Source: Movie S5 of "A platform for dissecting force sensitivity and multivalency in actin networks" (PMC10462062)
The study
The authors build a cell-free system from purified proteins to study how motor forces affect actin-binding proteins in multi-filament assemblies. An engineered capping protein complex (CPC) is designed to link two actin filaments by their plus (barbed) ends, giving a paired filament complex (PFC). Myosin-5, a plus-end directed motor, is fixed to the coverslip.

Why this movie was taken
It is part of the first description of the system on patterned motors. Chicken skeletal actin filaments, pre-mixed with CPC, were added to a coverslip carrying human myosin-5a in parallel stripes (nominally 10 µm wide, 10 µm passivated gaps), with ATP. One panel, TIRF microscopy. Fluorescent phalloidin-labelled F-actin is shown in inverted contrast (black); CPC is not shown. The uniform dark vertical bands of dense F-actin mark the myosin-5 stripes; the light bands are the gaps. Images were taken every 2 s, about 5 min by the printed clock (min:s). The first file frame is stamped 04:58, probably out of order. Scale bar 10 µm.

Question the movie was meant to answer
How do CPC-treated actin filaments on and between the myosin stripes behave over time while the motors are active?

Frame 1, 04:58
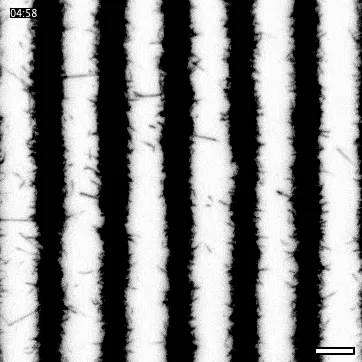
Myosin-5a fixed in stripes pulls on actin filaments whose plus ends may be joined by CPC. Each motor steps toward the plus end using ATP, so in ordinary gliding a filament travels minus end first. A single filament should run off the stripe edge, its minus end leading into the motor-free gap while its trailing plus end is held by the last motors. In a CPC-paired complex the two minus ends point outward, so motors on the two arms pull in opposite directions: the pair should stall and the plus-end junction should come under tension. The experiment asks whether such pairs form, hold and bear load.

At this moment the stripes are packed with F-actin, too dense to show individual filaments. Short filaments fringe nearly every edge and reach a few micrometres into the gaps, as expected if minus ends project from the motors, although polarity is not labelled. A few straight filaments span a whole gap, and probably include pairs pulled from both sides; with CPC unseen, a single long filament could look the same. Others reach only partway, and some short pieces have no visible attachment. Because the 04:58 stamp suggests a late state, this frame cannot show how the arrangement arose.

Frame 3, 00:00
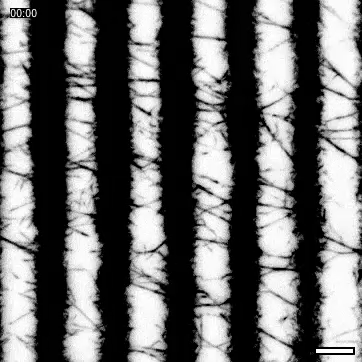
The actin now spans the motor-free gaps in large numbers. Because the clock has restarted at 00:00, this is the starting state and the sparse 04:58 frame is the end. The network therefore loses most of its bridges over about five minutes.

Many bridges run straight from stripe to stripe, which fits filaments held under tension. A CPC pair with its plus-end junction in the gap would be pulled outward by the motors on both sides. A single filament, by contrast, would be driven the same way by both stripes and should clear a gap within tens of seconds at typical myosin-5 speeds. Thicker bridges are probably several filaments side by side, while crossing, kinked or bent ones suggest uneven loading or recent landing.

The later loss could come from junction failure, filament breakage, one stripe winning the tug-of-war, or single filaments gliding away. Bleaching may contribute, and these two endpoints cannot separate the causes.

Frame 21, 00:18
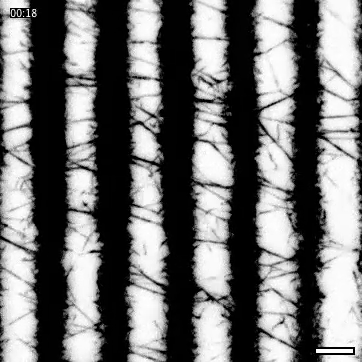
The bridges between stripes are turning over one by one, with some holding while others release and new ones form. Several keep nearly the same attachments for all 18 s. At typical myosin-5 gliding speeds a filament would travel several micrometres in that time, so this fits paired arms stalled against opposing motors. A long single filament sliding along its own axis could still look stationary.

Elsewhere slack is being taken up: in the third gap a kinked set of filaments becomes one straight, dense bridge within about 8 s, as expected if motors on both sides pull it taut and neighbours align. In the second gap a bridge disappears abruptly, leaving only a short piece near one stripe, which suggests junction failure, severing or detachment rather than bleaching.

New spans also appear in the fourth gap, probably as filaments are captured by the opposite stripe.

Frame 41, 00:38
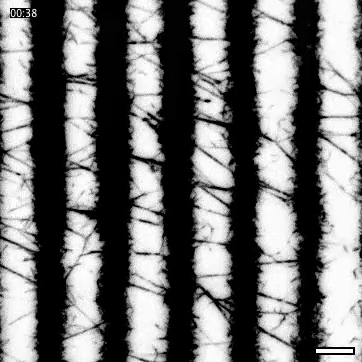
The network is sorting itself: slack, tangled bridges tighten into fewer straight ones, while others give way. Crossing filaments low in the fourth gap close into one dense diagonal, and a bent bridge higher in that gap straightens, as expected when opposing motors reel in slack and draw neighbours together.

Failure is faster, and not always final. In the fifth gap, a thick bridge is reduced to a fragment by 00:24 and gone by 00:26. A dense rod then lies along nearly the same path at 00:30-00:36, anchored on one stripe and ending just short of the other, and is gone at 00:38. It appears almost full length within about 2 s, far faster than myosin-5 glides a filament, so it is probably a severed or loose arm swinging back towards the coverslip, into the thin TIRF field. In the third gap, a tangle collapses into short, dense pieces beside one stripe, consistent with a lost attachment or one side winning.

Other bridges, such as the upper one in the fourth gap, hold throughout. At typical myosin-5 speeds, a single filament would have travelled about a gap width, so stalled CPC pairs become more likely, though long filaments or replacement within bundles remain possible.

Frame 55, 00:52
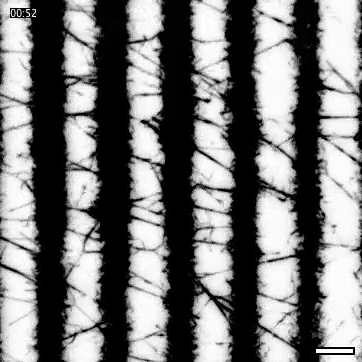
The bridges now fail partly as well as completely, as multi-filament bundles shed strands while the rest keep spanning the gap. The dense bridge midway up the third gap and the thick one above centre in the fourth stay dark until about 00:46, then are visibly thinner by 00:50. Neighbouring bridges in the sixth gap stay dark, so bleaching is unlikely. Individual links or filaments probably gave way while others still carried load, although strands lifting out of the TIRF field would also look thinner.

A diagonal near the middle of the fourth gap opens mid-span by 00:50, leaving pieces towards both stripes, so its weak point was in the gap rather than at an anchor. Weak spans also come and go: in the upper fifth gap, a faint branched web seen earlier returns at 00:40 and is gone by 00:48. Recruitment continues too. A dark, straight bridge forms across the second gap within about 2 s and holds, probably as slack filaments pull taut together, and a thin span appears low in the sixth gap.

The short, dense pieces in the third gap have barely moved in 14 s, which weakens my idea that one stripe was winning; they look jammed or poorly engaged by motors.

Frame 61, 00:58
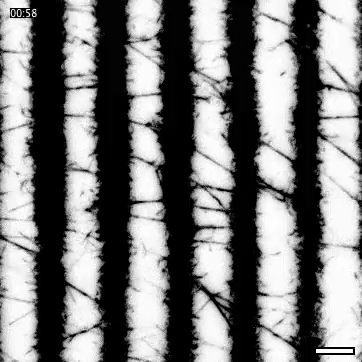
Losses outpace repairs in this interval, and even thick bridges can fail in one step. In the fifth gap a dense bridge below the middle collapses within 2 s, leaving a short piece. When one strand yields, the others probably inherit its load and give way in turn, though loss of a shared anchor would look similar. In the lower first gap another thick bridge thins, then disappears over about 4 s, closer to strand-by-strand failure.

Motors still gather slack. Crossing filaments midway down the third gap become one dense, straight bridge by 00:56, and a loop high in the second resolves into two taut, parallel spans. In the fourth gap, the diagonal that had parted mid-span becomes a rod projecting from one stripe at 00:54 and reaches the other at 00:56-00:58, touching down farther along its edge than before. This looks like recapture of a broken bridge's arm; the tip moves about 2 µm in 2 s, faster than myosin-5 gliding usually is.

The dense pieces in the third gap now compact toward one stripe while a thin strand ties them to the other, so they are not simply jammed, as I suggested. The sixth gap's main bridges persist, arguing against general bleaching.

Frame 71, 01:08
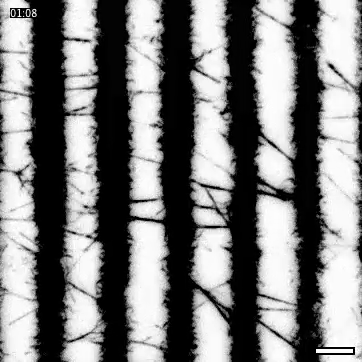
Bridges change strength by gaining and losing strands, and tightening does not guarantee survival. In the third gap, the lower of two neighbouring spans starts faint and is clearly denser by 01:02, then stays dense. Slack filaments have probably been drawn alongside it, spreading the load. Higher in that gap, motors pull a bent bridge into a dense, straight span by 01:02-01:04, but by 01:08 it is thin. Some strands or plus-end links probably gave way once taut, although CPC failure and filament breakage look alike here.

Slack also becomes load-bearing elsewhere: a bent piece high in the second gap gives way to a straight, dense span by 01:04, and a web low in the fifth resolves into two taut bridges. In the lower first gap, a dense span stands at 01:04, where a bridge was lost at 00:58, and has faded by 01:06. Filaments there either remade a contact that held for only seconds or briefly dropped back into the TIRF field, so a vanished bridge is not always a broken one.

The sixth gap's main bridges have now thinned, so they no longer argue against bleaching; the simultaneous darkening in the third gap does. A branched junction in the first gap holds for several seconds, suggesting arms pulled in more than two directions, or overlapping filaments.

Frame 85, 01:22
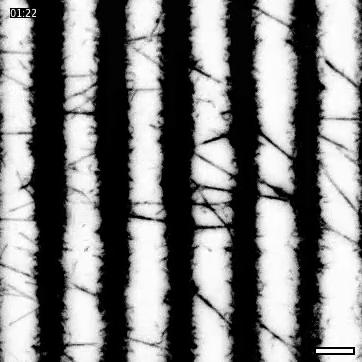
Filaments at the stripe edges can rebuild lost bridges within seconds. Low in the fourth gap, a thick diagonal breaks by 01:10, leaving a rod beside one stripe that is gone by 01:12. New strands cross the same site by 01:14-01:16, and a dense bridge stands there by 01:22, probably recruited from nearby filaments. Higher in that gap, motors tighten an arched strand into a straight span, which then thickens as neighbours probably align with it. The sixth gap shows capture itself: a bent strand projecting from one stripe reaches the other by 01:12, hangs as an arc until 01:16 and is nearly straight by 01:20, as expected once motors on both sides pull on it.

Elsewhere, bridges fail. In the third gap, the upper of two neighbouring spans thins by 01:14 and is gone by 01:18, while the lower stays dense, so bleaching is not the cause; a thin strand crosses again by 01:22. In the second gap, a bridge below the middle thins, bends and disappears, as if it lost tension before releasing.

The first gap's branched junction loses one arm and is drawn toward the opposite stripe. This favours physically connected arms over my alternative of overlapping filaments, though entanglement could link them without CPC.

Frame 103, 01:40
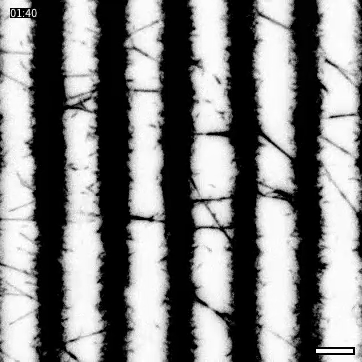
Motors reorient loaded bridges as well as straightening them. In the fourth gap, a dense slanted bridge gains a thin second strand beside one anchor by 01:28. By 01:34-01:36 the slanted path has given way to a nearly perpendicular one, which stays dense. Load probably passed to the shorter strand and the bundle zipped onto it, although slipping of the anchor along the stripe edge could look the same.

Just below, one diagonal disappears by 01:28 and a dense neighbour is lost between 01:28 and 01:30. New strands cross there by 01:34, and one survives to 01:40, so rebuilding recurs but is incomplete. In the lower second gap, a bridge is lost by 01:34; a partial rod projects at 01:36, then is gone, leaving no lasting replacement.

Connected strands also share load: bridges high in the second gap form a branched junction by 01:40, while the fifth gap's dense bundle opens into several strands. The first gap's junction is lost, so its connection was temporary. CPC links and simple entanglement remain indistinguishable.

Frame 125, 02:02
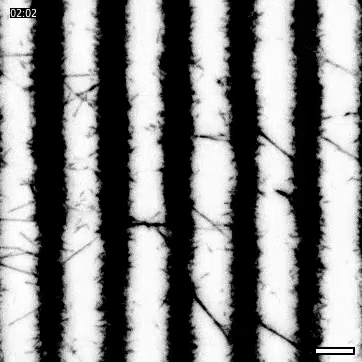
Bundles now appear to fail where fewest strands carry the load. In the fifth gap, the strands that had opened apart draw back together by 01:50. The thin side then weakens and is lost by 01:58, leaving a dense stub on the opposite stripe. A long-lived bridge in the sixth gap breaks more clearly: it is kinked near one end from 01:54, then parts between 01:58 and 02:00, leaving a stub on each stripe. One arm shortens by nearly 5 µm in that step, too fast for gliding, so it probably recoiled or lifted off the surface as tension was lost. Motors should reel in a freed arm whose minus end points into the stripe, yet these stubs are still there at 02:02, so their filaments may have mixed polarity or be tangled.

Bundles with several arms tolerate rearrangement. The third gap's dense bridge grows side arms, looks X-shaped by 01:58 and still spans at 02:02, suggesting load shifts among connected filaments. In the fourth gap, the kinked lower diagonal straightens as one anchor moves several micrometres along the stripe edge, while the bridge above centre thickens, then thins after 01:54.

Losses dominate the upper third gap, whose three spans all go by 01:58. Low in the fifth, a faint strand becomes a dense bridge, probably by recruiting neighbours, so bleaching cannot explain the pattern.

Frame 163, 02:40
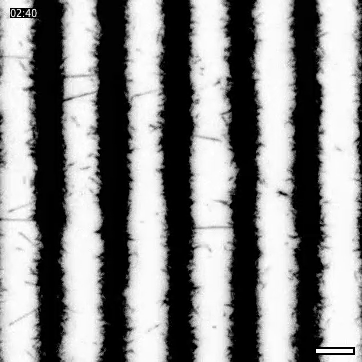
Bridge loss now outpaces rebuilding, and even thick bundles dwindle, probably because each lost strand shifts load onto the rest while fewer loose filaments remain to recruit. The third gap's X-shaped bridge fans into several arms by 02:08 and drops to one main path by 02:20. It is absent at 02:32, spans again at 02:34-02:36 and is gone by 02:38, so load-sharing only delayed its failure. Its densest part shifts from one stripe toward the other by 02:26 and is back by 02:36, more like material redistributing or tilting out of the TIRF field than one side's motors winning.

The fourth gap's lower diagonal also thins before it goes, whereas the fifth gap's lower bridge is still dense at 02:22 and gone by 02:26. The sixth gap loses all its spans, and the two stubs of its broken bridge vanish in turn, by 02:08 and 02:14.

Repair persists: crossing strands high in the second gap resolve into a straight span. Midway down the fourth gap, a bridge lost by 02:06 is back on the same line at 02:22, weakens from 02:30 and returns at 02:38. Such exact returns suggest filaments that stayed attached and lifted away, or recapture at the same anchors.

In the first gap, two partial rods hardly move for 38 s, so they are probably stuck or poorly engaged by motors. Two straight spans there also hold throughout. Their little-changed density argues against bleaching as the main cause of loss.

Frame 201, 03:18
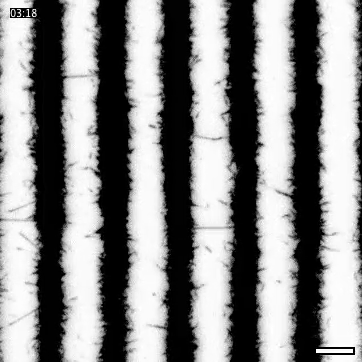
The network is down to a few long-lived bridges, and new contacts rarely become dense, probably because few loose filaments remain to recruit. The straight lower bridge in the fourth gap, the upper one in the second and the lower straight span in the first persist for all 38 s, long enough for a freely gliding filament to clear a gap at typical myosin-5 speeds. The first gap's span has been there since 00:00. Stalled CPC pairs fit, but the first gap's rods also stay put without visibly spanning, so sticking to the passivated surface is an alternative.

Loss continues: the third gap's slanted bridge is gone by 02:46, and the first gap's upper span, unbroken since 00:00, is gone by 03:16. The second gap's dense lower bridge fades at 02:48, recovers at 02:50, fades and partly recovers again, and is gone by 03:00. Its recoveries suggest that it was moving in and out of the TIRF field before release, rather than simply shedding strands.

Higher in the fourth gap, a rod keeps one anchor while a thin, bent extension reaches towards the opposite stripe at 02:50-02:56 and again from 03:08. The bend implies little tension, so this contact probably bears little load. In the fifth gap, the dense stub becomes a longer, paler rod reaching much of the way across, perhaps by uncoiling or filament sliding.

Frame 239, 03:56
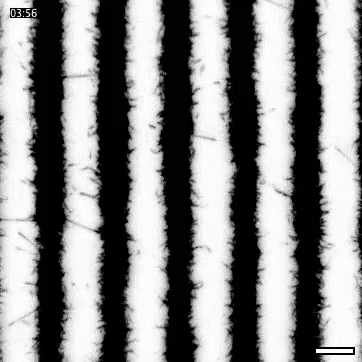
Long survival does not protect a bridge from sudden failure. The straight lower bridge in the fourth gap, unchanged over the previous 38 s, still spans at 03:20 but is gone by 03:22. This fits a link or filament giving way under sustained load, though a lost anchor is possible. Two straight spans outlast it: the second gap's upper bridge, little changed since about 01:24, and the first gap's lower one, in place since 00:00. Neither has become fainter, so bleaching explains little of the loss.

New contacts still form. In the upper third gap a dense bridge stands at 03:22, absent both 2 s before and 2 s after, so filaments there can assemble a span that holds for only moments. Low in the second gap, a diagonal span appears by 03:30 and holds to 03:56; its straight, stable path fits opposing pulls, tempering my view that few filaments remain to recruit. A faint oblique strand at the top of the fifth gap also stands from 03:40.

Higher in the fourth gap, the rod's bent extension is absent at 03:34-03:46, returns at 03:48-03:50 and is gone again by 03:52, while its anchor persists. The rod looks straight without it, so the far contact is probably weak and intermittent. The fifth gap's rod shortens and lengthens repeatedly, favouring flexing or partial visibility over steady filament sliding.

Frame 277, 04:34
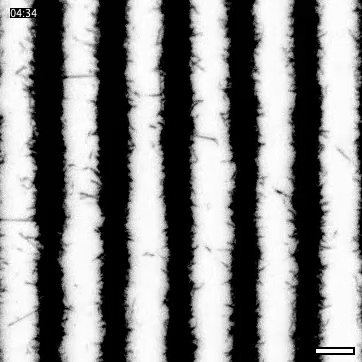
The network now holds a few stable bridges, while newer contacts fail or flicker without thickening. The second gap's lower diagonal, which appeared by 03:30, is gone by 03:58, so the repair that tempered my view lasted only about half a minute. Its abrupt loss fits a link, filament or anchor giving way. The faint strand at the top of the fifth gap does a little better, holding until about 04:30 before it too is lost, after some 50 s. The second gap's upper bridge still spans, little changed for about three minutes, as a balanced CPC pair would, and the first gap's lower span also holds, though surface sticking remains possible.

In the upper third gap, a thin span appears at 04:02, is gone by 04:06, then re-forms at 04:16-04:20 with a slight bend and remains faint at 04:34. Edge filaments are probably still making contacts across the gap. Lower in that gap, a faint span at 04:20 is reduced to a short piece by 04:28.

The fourth gap's rod keeps nearly the same length throughout, which argues against a freely gliding filament. Its tip bends at 04:34, so that end is probably not under steady tension.

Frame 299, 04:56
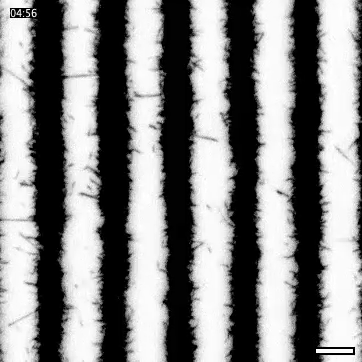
Motors can still turn a weak contact into a dense bridge, even in this depleted network. In the upper third gap, the faint span gains a forked end and short neighbouring pieces by 04:38. The fork draws together by 04:48, and a straight, darker bridge remains at 04:56, probably because opposing motors took up slack and zipped strands together. The local darkening again argues against bleaching alone.

Capture does not always succeed. Lower in that gap, a short piece becomes a bent, tent-like contact by 04:38, shrinks to a fragment and is gone by 04:52, so it probably never came under balanced tension. A diagonal strand in the fourth gap at 04:40 is gone by 04:44, while a thin diagonal appears in the upper first gap only at 04:56.

The second gap's upper bridge still spans, nearly unchanged for about three and a half minutes, and the first gap's lower span has not broken since 00:00. Both are consistent with stalled CPC pairs, though their polarity and junctions remain unseen.

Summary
Myosin-5a on the stripes steps toward actin plus ends. A lone filament should therefore glide minus end first off a stripe, whereas a CPC pair caught between two stripes should be pulled from both sides and stall. At 00:00 actin already bridged the gaps in large numbers. From 00:18 to about 01:22 the network sorted itself: motors appeared to reel in slack, crossing filaments zipped into straight, dense bridges, and strands near the edges were captured by the opposite stripe and straightened (sixth gap, 01:12-01:20). Bridges also failed, some strand by strand over several seconds, others within 2 s; one in the sixth gap parted at 01:58-02:00, leaving a stub on each stripe. Actin in the middle of the gaps fell from about 16% cover at 00:00 to 10% at 01:04 and 3.5% at 02:08, then levelled off near 1.3-1.5% from 02:40. The survivors include long-lived spans, and even these could fail suddenly (fourth gap, 03:20-03:22), yet a faint third-gap contact still became a dense bridge by 04:56. At 04:58 the stripes remain packed with actin, fringed by short filaments.

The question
The movie answers it partly. It clearly shows the behaviour: on the stripes actin stays dense, and between them filaments form straight bridges that tighten, merge, break and re-form, then mostly disappear by 02:40. Individual motion on the stripes cannot be resolved. Bridges that outlast the time a gliding filament needs to clear a gap fit CPC pairs stalled by opposing motors: the first gap's lower span holds from 00:00 to 04:58, and the second gap's upper bridge is nearly unchanged from about 01:24. In the companion stripe movie (S6), crooked filaments straighten after ATP is added, which supports reading straightness as motor pull. The movie does not prove CPC pairing. CPC and polarity are unseen, no CPC-free control is shown, and junction failure, filament severing and anchor loss look alike. In the companion single-pair movie (S1), many late, isolated filaments hardly move on motors, so immobility alone is weak evidence. Bleaching explains little of the loss, because the long-lived spans do not fade.

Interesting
1. Late full spans lie nearly perpendicular to the stripes (03:18, 04:58), whereas many early ones were oblique. The longest-lived spans in the first and second gaps were already perpendicular early on, so oblique ones may fail sooner; the fourth gap's bridge did reorient at 01:28-01:36, so motors can also shorten a path. I am moderately sure of the trend, but few survivors remain. Tracking angle and lifetime, with varied gap widths, would test this.

2. An oblique rod low in the first gap keeps its place and angle from 00:00 to 04:58 without visibly spanning. It may be stuck to the passivated surface, which would weaken immobility as evidence for tension. Persistence is clear; the cause is a guess. Speckle-labelled filaments, CPC-free and motor-free controls, or a laser cut to look for recoil would help.

3. Some bridges vanish and return on the same line within seconds (first gap 01:04, third gap 02:32-02:36, fourth gap 02:06-02:22). They may lift out of the thin TIRF field while still attached, or be recaptured at the same anchors, so not every disappearance is a rupture. The returns are clear, the mechanism is not. Imaging at two depths, with two-colour filaments and labelled CPC at a faster rate, would separate lifting from breaking and could locate the first break in bundles that collapse in one step.

